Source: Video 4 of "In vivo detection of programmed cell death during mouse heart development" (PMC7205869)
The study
The authors made mouse embryonic stem cells and a transgenic mouse line that express secreted human Annexin V fused to YFP (sA5-YFP) from the ubiquitous CAG promoter. Annexin V binds phosphatidylserine, which dying cells expose on their outer membrane, so bound reporter should appear as bright signal; unbound reporter gives a weak background. They test the reporter in cells, embryos and developing hearts.

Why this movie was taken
To test live imaging with the reporter during normal development, with no death-inducing treatment. A transgenic E8.0 embryo was cultured ex vivo at 37 °C and 5% CO2 in medium with 50% rat serum, and its cranial neural tube (hindbrain) region was filmed by confocal microscopy during closure. Each frame is a maximum projection of 20 planes 10 µm apart, one every 3 min for about 10 h. Left: apparently YFP alone, in a blue-to-green colour scale. Right: apparently YFP in yellow over transmitted light. The panels are not labelled. A clock is printed at the top; the printed scale bar is 250 µm.

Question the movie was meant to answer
Where and when does bright reporter signal occur during neural tube closure, and how does it behave over time?

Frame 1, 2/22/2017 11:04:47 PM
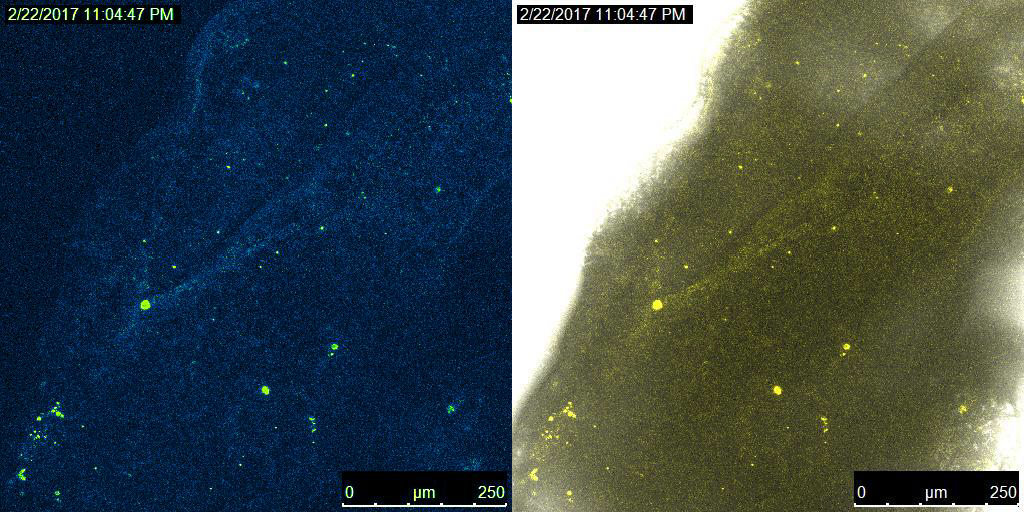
The hindbrain of this E8.0 embryo is at the stage when its neural plate is becoming a tube: paired folds of neuroepithelium rise, bend toward each other and fuse at the dorsal midline, while surface ectoderm seals over them. From other work, some cells die along the fold margins and midline during closure, and neural crest leaves from the same borders. Normally a flippase keeps phosphatidylserine on the inner membrane leaflet. In apoptosis, caspases inactivate the flippase and activate a scramblase, so the lipid reaches the surface, where secreted sA5-YFP can bind it in the presence of calcium. Neighbouring cells or phagocytes then usually engulf the corpse.

At the start, most of the tissue carries only weak reporter, consistent with unbound protein and few dying cells. Faint paired bands converge toward one bright body and are probably the fold margins, with the gap between them still open. That body is about 15 µm across, the size of a whole rounded cell; scattered points of about 5 µm or less, and clusters near one tissue edge, fit apoptotic fragments. These deaths began before filming, and some may reflect dissection damage. Annexin also labels necrotic cells, so brightness alone does not prove apoptosis.

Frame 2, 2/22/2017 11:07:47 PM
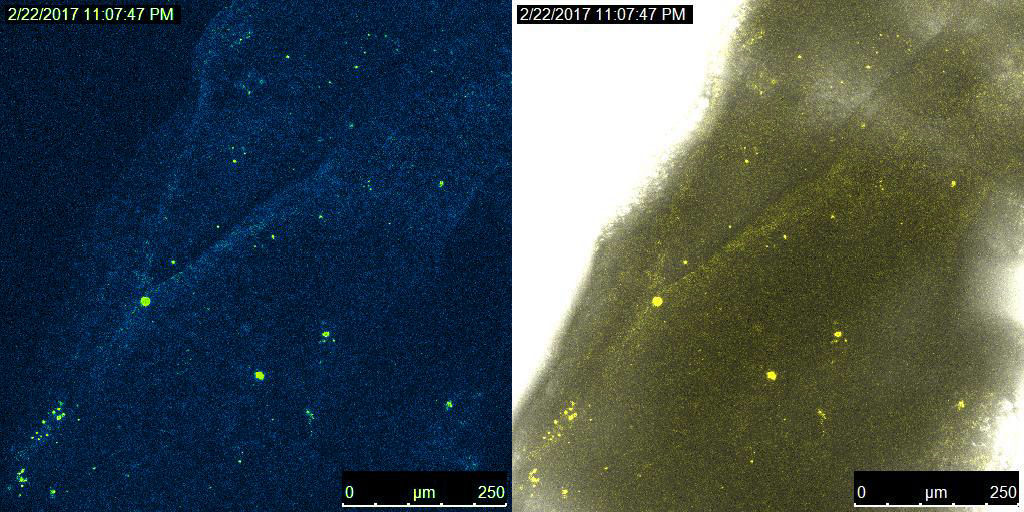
The hindbrain tissue shifts and deforms in the image over these three minutes, while no new large dying cell appears. The nearest dying cells lateral to one fold ride about 24 µm up and toward it, those farther out move only 7–12 µm, and the large body at the fork about 6 µm. On the other side, small fragments and the tissue edge shift slightly inward. This unequal movement is not simple stage drift, yet up to 8 µm/min is fast for neural folding. The embryo is more likely settling or tilting in culture, because cells at different depths then shift by different amounts.

The fold margins now stand out as two continuous bands meeting near the large body, which supports the earlier reading of an open gap closing from a fork. Their clearer signal probably reflects a changed tissue angle or focus, not sudden phosphatidylserine exposure along the whole margin.

The established corpses keep their bound reporter, and most remain recognisable, so clearance takes longer than this interval.

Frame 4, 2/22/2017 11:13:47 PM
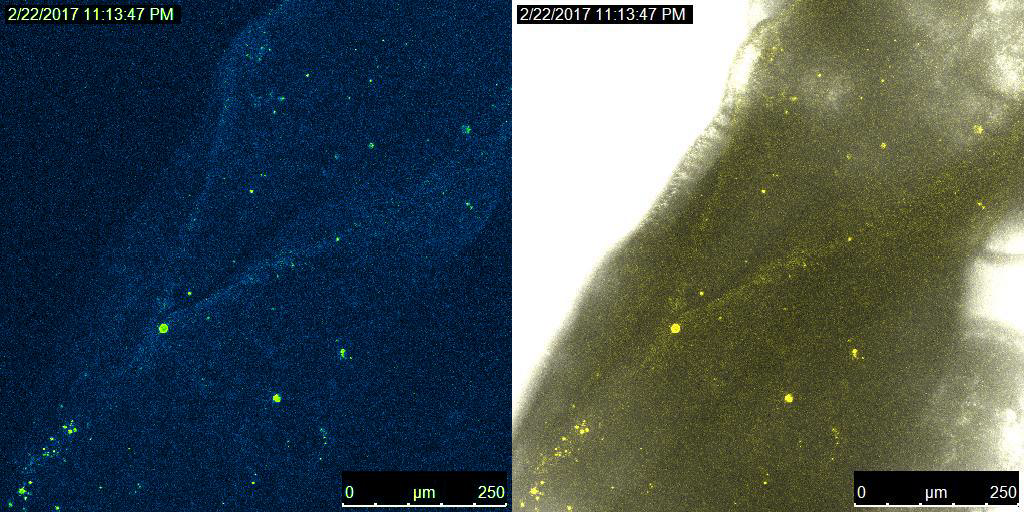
The embryo mainly shifts as a block over these six minutes, with no clear progress in closure. The large body at the fork and the dying cells lateral to it travel roughly 35–50 µm in a common direction. They move unevenly midway, but the fork body and the brightest lateral corpse end within a few micrometres of their starting spacing, as settling or tilting would give. The fold margins still diverge from the fork, so the gap remains open.

The fork corpse stays whole and strongly labelled, now with a hint of a brighter rim, as expected if sA5-YFP coats its surface. Smaller debris is less stable: one lateral corpse fades and disappears, while a loose cluster about 12 µm across appears between the diverging folds, beside one margin, within three minutes. Clearance and new phosphatidylserine exposure could produce these changes, but with the embryo tilting, cells may simply have left or entered the imaged depth.

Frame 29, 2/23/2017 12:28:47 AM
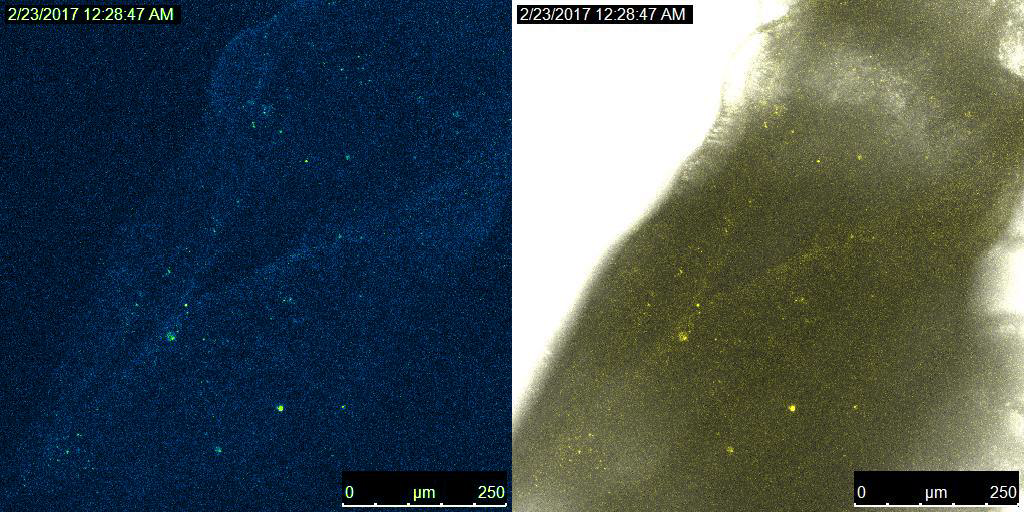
The corpse at the fork is being broken down while the fold gap in front of it closes a little. Its label thins to a rim by about 11:40 PM, which strengthens the earlier hint of surface-bound sA5-YFP, then dims and becomes a granular cluster by 12:28 AM. This probably reflects late fragmentation or engulfment; in other systems, acid phagosomes quench YFP and digest the corpse. A lateral corpse stays bright while shrinking, so bleaching alone does not explain the loss.

Smaller deaths turn over faster. Lateral to the fold, one cluster appears around 11:52 PM and another by 12:04 AM, and both are fading within about half an hour, fitting quick fragmentation and clearance. Debris at the tissue edge is mostly lost by 11:37 PM, though a depth change could contribute. Together, bound reporter in the field falls by about two thirds. New small points gather beside the fork and the neighbouring fold margin, consistent with death at the closing border.

The tip of the gap moves from about 40 µm ahead of the fork corpse at 11:46 to about 70 µm by 12:28, roughly 0.7 µm/min, while the fork and lateral corpses change spacing by only about 10 µm. The folds are therefore probably joining from the fork outward, as in the zippering seen in other live mouse hindbrains [PMC8126771], although tilting may add a little.

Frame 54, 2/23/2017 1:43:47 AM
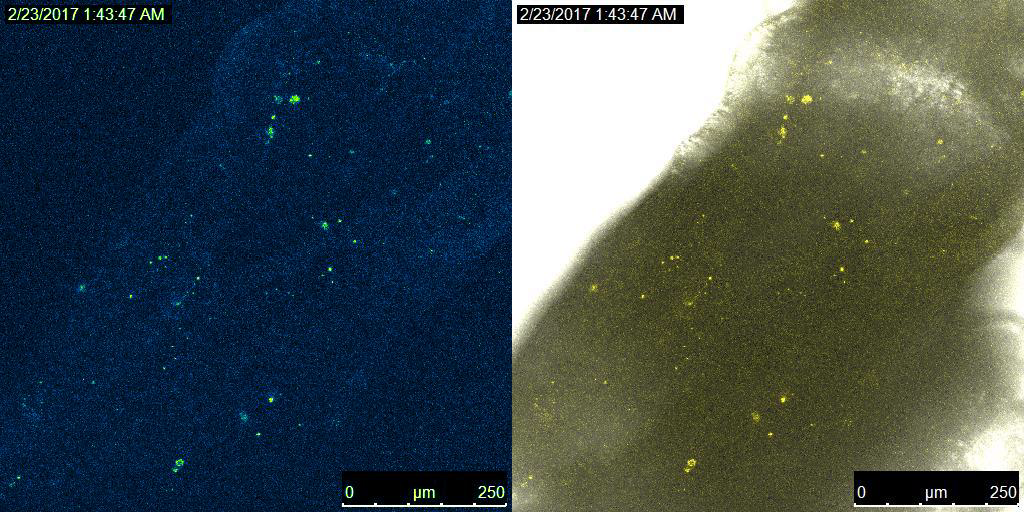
New deaths now outpace clearance, so bound reporter more than doubles across several separate sites instead of spreading from one. A cell lateral to the fold becomes strongly labelled by 12:40 AM and still has a bright rim an hour later. Near the upper tissue edge, where small fragments already lay, a cluster brightens by 12:52 and resolves into several bodies up to about 15 µm across. Another cell lights up farther along the same fold margin, away from the fork, by 1:19.

Clearance varies: a cell about 65 µm from the old fork corpse peaks near 1:04 and shrinks to a speck by 1:31, while the fork corpse fades to a faint patch. Differences in engulfment timing or phagosome acidification could explain this spread.

The gap's tip lies about 95 µm ahead of the fork corpse by 1:16, some 25 µm farther than at 12:28, and then stops advancing as it becomes blunt; tilting may contribute to either change. A few small points sit along the newly joined stretch and others on the opposite fold margin, which fits death at the closing border. Another row of points lies about 40–70 µm lateral to the midline, so not all these deaths belong to fusion. Culture stress may add to them.

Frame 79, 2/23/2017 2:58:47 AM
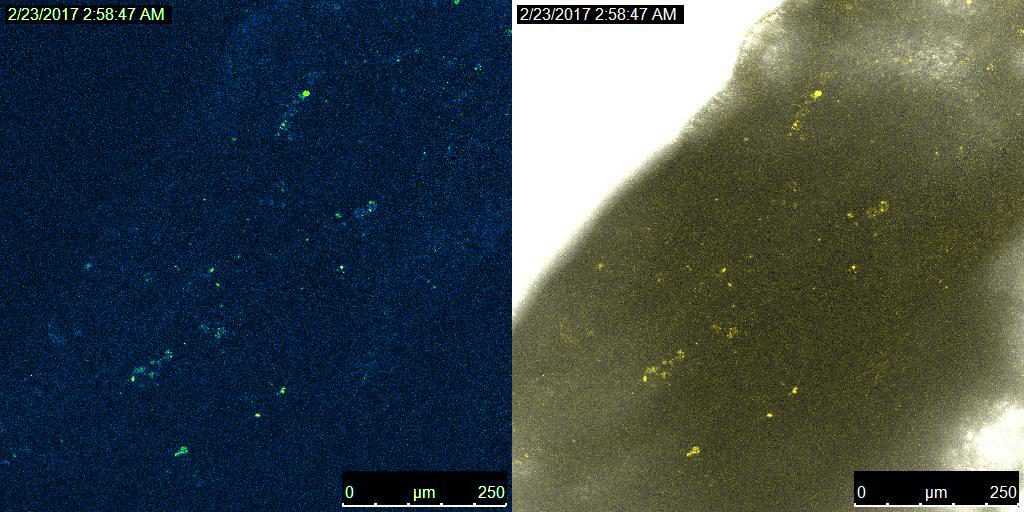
Death and clearance now look closer to balance, with bound reporter highest around 2:22 and lower by 2:58: new cells expose phosphatidylserine while older corpses break up. Between the fold and the tissue edge, a cell labels faintly by 1:55, brightens by 2:07, and gains labelled bodies beside it by 2:34. By 2:58 they form a dim chain of fragments about 65 µm long. That length suggests several neighbouring deaths or fragments carried apart, perhaps by phagocytes, which are not visible here. Another cluster nearer the edge peaks around 2:22 and is almost gone by 2:58.

Farther along the fold margin from the fork, the earlier dying cell fragments while rim-labelled bodies appear beside it from about 2:07, probably a second death. In the upper group, one body becomes granular and fades. Its neighbour is two-lobed until about 2:46; then one lobe dims and a compact bright body remains. This contrast within one field argues for differences in corpse processing rather than uniform bleaching.

The row of points lateral to the midline thins out. The gap stays open with a blunt tip until about 2:30, after which its outline is lost, while a faint seam still marks the probable joined midline behind it. Further closure cannot be separated from tilting.

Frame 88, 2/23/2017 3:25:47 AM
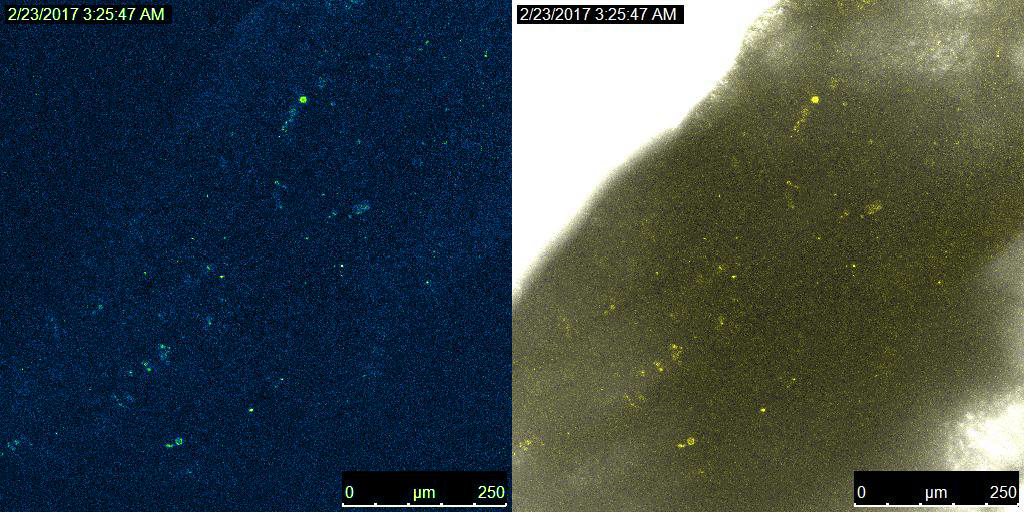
Most dying cells here are being broken down, with only small new deaths, so clearance now probably outpaces new phosphatidylserine exposure. The paired bodies along the fold margin lose their crisp rims and merge into one dim granular patch by 3:25. In the upper group, the fragmented corpse thins into a faint trail about 35 µm long, while its neighbour stays bright, compact and round, roughly 11 µm across. That one has probably not yet been engulfed or digested.

Near the lower tissue, a bright elongated corpse resolves into a hollow ring about 12 µm wide with a small fragment beside it, as surface-bound sA5-YFP on a rounded cell or large bleb would look. Toward the tissue edge, one small cluster is gone by about 3:07 and another appears about 60 µm away by 3:16, probably a separate death. A loose group of small labelled bodies also appears farther along that edge from about 3:04.

The upper and lower corpses come about 20 µm closer while those between barely move. Simple drift cannot explain this; bending, tissue shortening or tilting could.

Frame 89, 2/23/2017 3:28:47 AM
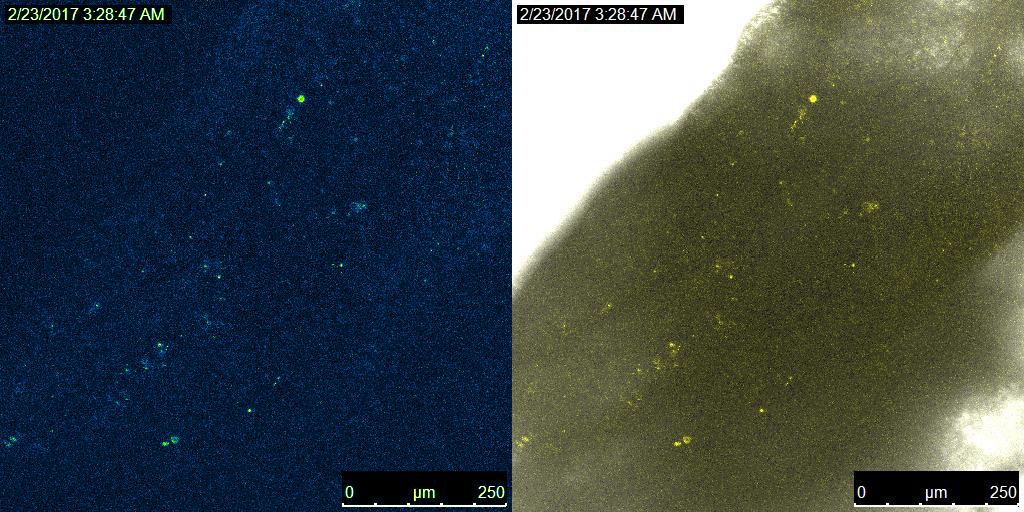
The balance between cell death and clearance barely changes over these three minutes. Established corpses keep their bound sA5-YFP while the tissue shifts about 3–6 µm in a common direction, so this step adds no support for bending or shortening.

The compact upper corpse remains round and bright beside its neighbour's dim fragment trail, still consistent with delayed engulfment or digestion. The lower rim-labelled corpse looks less evenly ringed, and the fragment beside it is now about as bright. Continued blebbing or breakup could do this, but so could a small rotation or change of depth. The merged patch along the fold margin stays faint and granular.

Between the fold and the tissue edge, some fragments dim and a few weak specks appear, too close to frame-to-frame flicker to count as clearance or new deaths. Corpse processing here evidently takes longer than one three-minute interval. Neural fold closure still cannot be judged.

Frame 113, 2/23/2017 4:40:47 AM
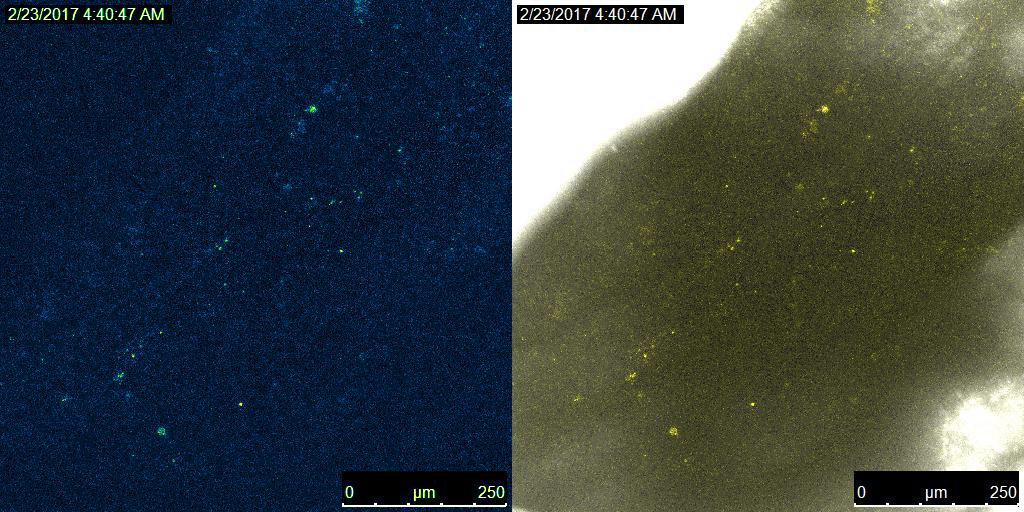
Dying cells are still being processed at very different rates while the embryo slowly changes its shape or attitude in the field. The lower ring-labelled corpse loses its clear outline after about 4:04 and by 4:40 is a dimmer granular cluster about 12 µm across, probably fragmented or engulfed. The compact upper corpse, labelled for roughly three hours, stays bright but becomes irregular, suggesting breakup has begun; its neighbour is now a diffuse patch.

The granular patch along the fold margin fades by 4:16, then separate small points appear around its site by 4:28. They could be new deaths or dispersed remnants. Farther down, a fragment cluster brightens from about 4:04. The specks beside it are remnants of the earlier fragment chain between the fold and the tissue edge, not a new row of deaths.

The upper corpse and a persistent mid-tissue corpse come about 40 µm closer, whereas mid and lower ones separate by about 20 µm. The tissue edge also moves outward by about 25 µm. Uneven bending or growth could do this, but so could a slow roll that shifts cells at different depths by different amounts. The gap is no longer resolved; only a faint seam remains along the probable joined midline, so closure cannot be judged.

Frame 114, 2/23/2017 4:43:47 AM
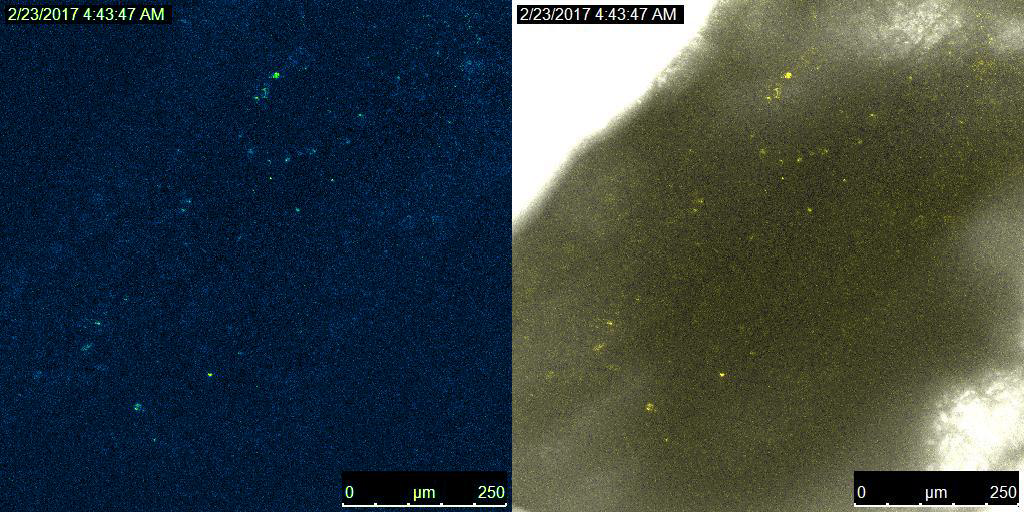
The embryo lurches as a whole, while the pattern of dying cells survives almost intact. Established corpses in the upper, middle and lower tissue all move the same way, toward the nearby tissue margin, by about 50–95 µm in three minutes. That is far too fast for neural fold closure. The margin itself advances only about 30 µm and the middle corpses travel farthest, as expected if a rounded embryo rolls or tilts in its medium.

The spacing trends of the preceding hour recur in this single lurch, with upper and middle corpses roughly 13 µm closer and middle and lower ones slightly farther apart, so slow rolling probably explains much of the earlier change too.

The compact upper corpse remains strongly labelled. Its diffuse neighbour now resolves into fragments, whereas a mid-tissue corpse dims. Because the roll changes depth and viewing angle, neither change shows fresh phosphatidylserine exposure or clearance, and I see no convincing new death. Closure remains unresolved.

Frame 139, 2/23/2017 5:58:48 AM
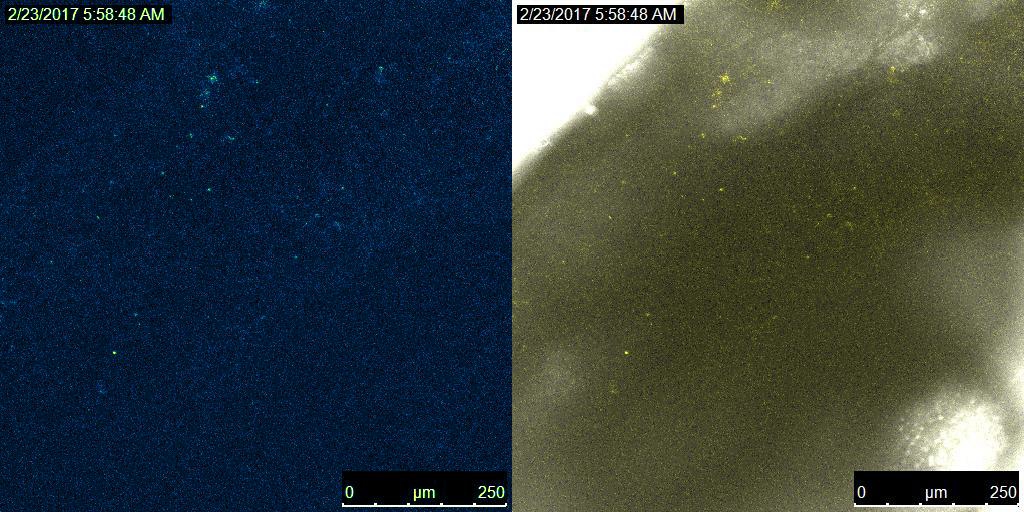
The dying-cell population is thinning: the longest-lived corpse finally breaks up and no large new phosphatidylserine-positive cell appears. The compact upper corpse stays bright until about 5:07, turns granular by 5:22, and by 5:58 is a dim cluster of fragments about 15 µm across beside its neighbour's remains. That is probably late fragmentation or engulfment, more than four hours after labelling. A small compact body in the lower tissue keeps its bright reporter throughout, so its membrane probably remains exposed and undigested. The lower granular corpse fades after 5:07, through clearance or a change of depth.

The embryo keeps rolling after the lurch, then settles: the upper corpse travels about 40 µm in the first 12 minutes, 30 in the next 12, and hardly moves after 5:22. The lower body shifts about 145 µm overall against roughly 95 for the upper, which fits rotation. This carries the lateral clusters out of view, so part of the apparent decline is not clearance. Neural fold closure remains unreadable.

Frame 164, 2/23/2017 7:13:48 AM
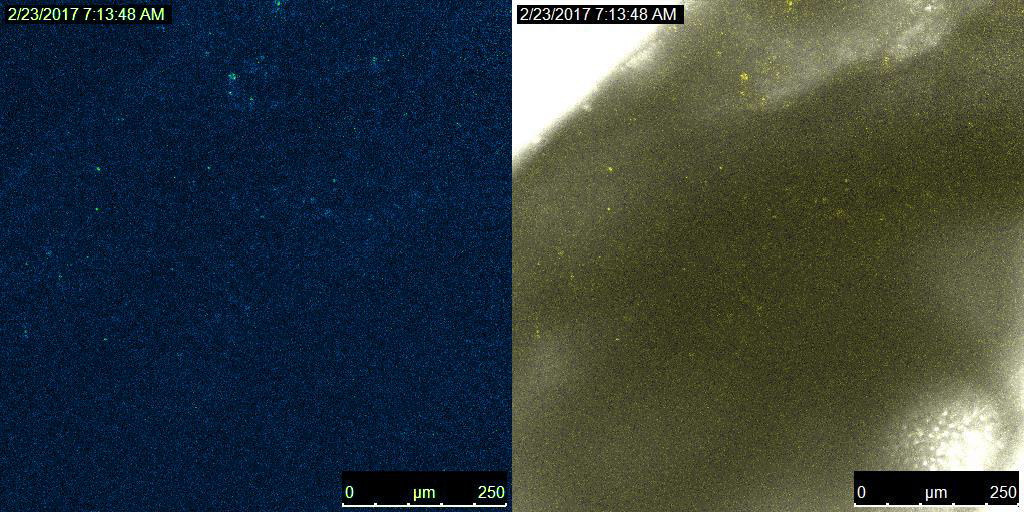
Late corpse remnants are being cleared unevenly, with only small new exposures of phosphatidylserine. The compact lower body stays bright until about 6:22, then fades to a faint speck by 7:01. Its neighbours keep their label and it moves only about 25 µm, so digestion or breakup is more likely than general bleaching, though a depth change is possible. The upper corpse's remains persist as a few tight lobes about 12 µm across while the trail beside them thins, so breakup did not mean prompt clearance. Near the lateral margin, a faint speck brightens by 6:34 and persists, probably a fragment or bleb newly exposing phosphatidylserine. Dim points farther down that margin could be new deaths or cells turning into view.

Movement is now slow: the upper and middle remnants come about 25 µm closer over 75 minutes, the margin advances slightly, and the paler upper region narrows. Gradual bending or growth would fit, as would slow rolling, but no fold fusion is visible.

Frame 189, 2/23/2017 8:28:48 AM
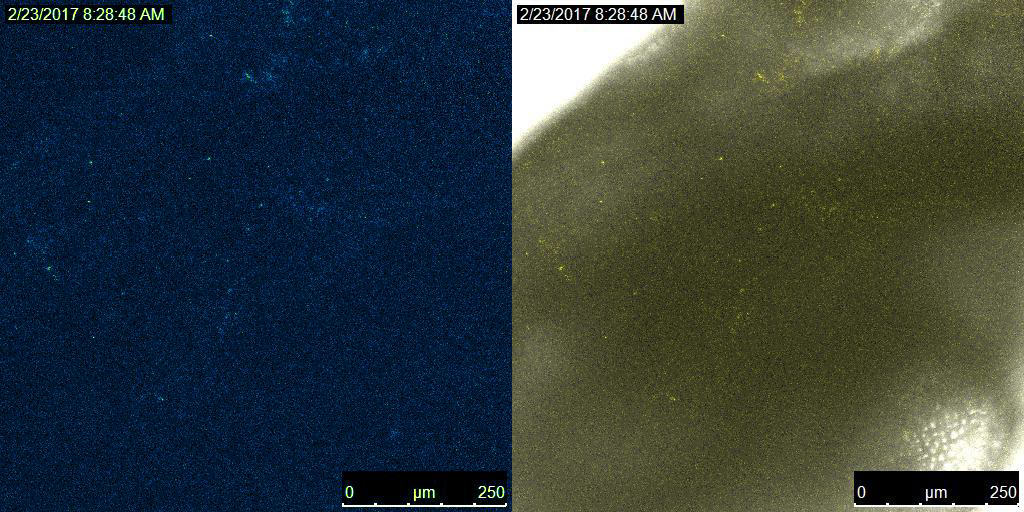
New cells are exposing phosphatidylserine near the lateral margin while an older corpse disperses. Two faint spots become ragged sA5-YFP clusters about 45 µm apart from 7:25, brighten through 8:04, then fade: by 8:28 one is a diffuse patch and the other a bright speck with debris. Neighbouring compact specks stay labelled and move together by only about 15 µm. This favours local death and fragmentation over rolling into view for the dim marginal points noted earlier, though depth change is not excluded. On the opposite side, near a translucent structure, a dim patch about the size of a whole cell appears by 7:49, is brightest around 8:00 and persists, probably another death or a cell coming into focus.

The upper corpse's tight lobes loosen by 7:37 and end as dim, scattered fragments across roughly 40 µm, probably during late breakup or uptake by neighbours. Deeper in the tissue, small points gather into a weak, irregular line, possibly minor deaths or dispersed debris; another speck appears by 7:25 and persists.

The upper remains move about 25 µm away from the lateral margin while the marginal specks shift slightly toward it, so tissue deformation or rotation continues. Neural fold fusion cannot be seen.

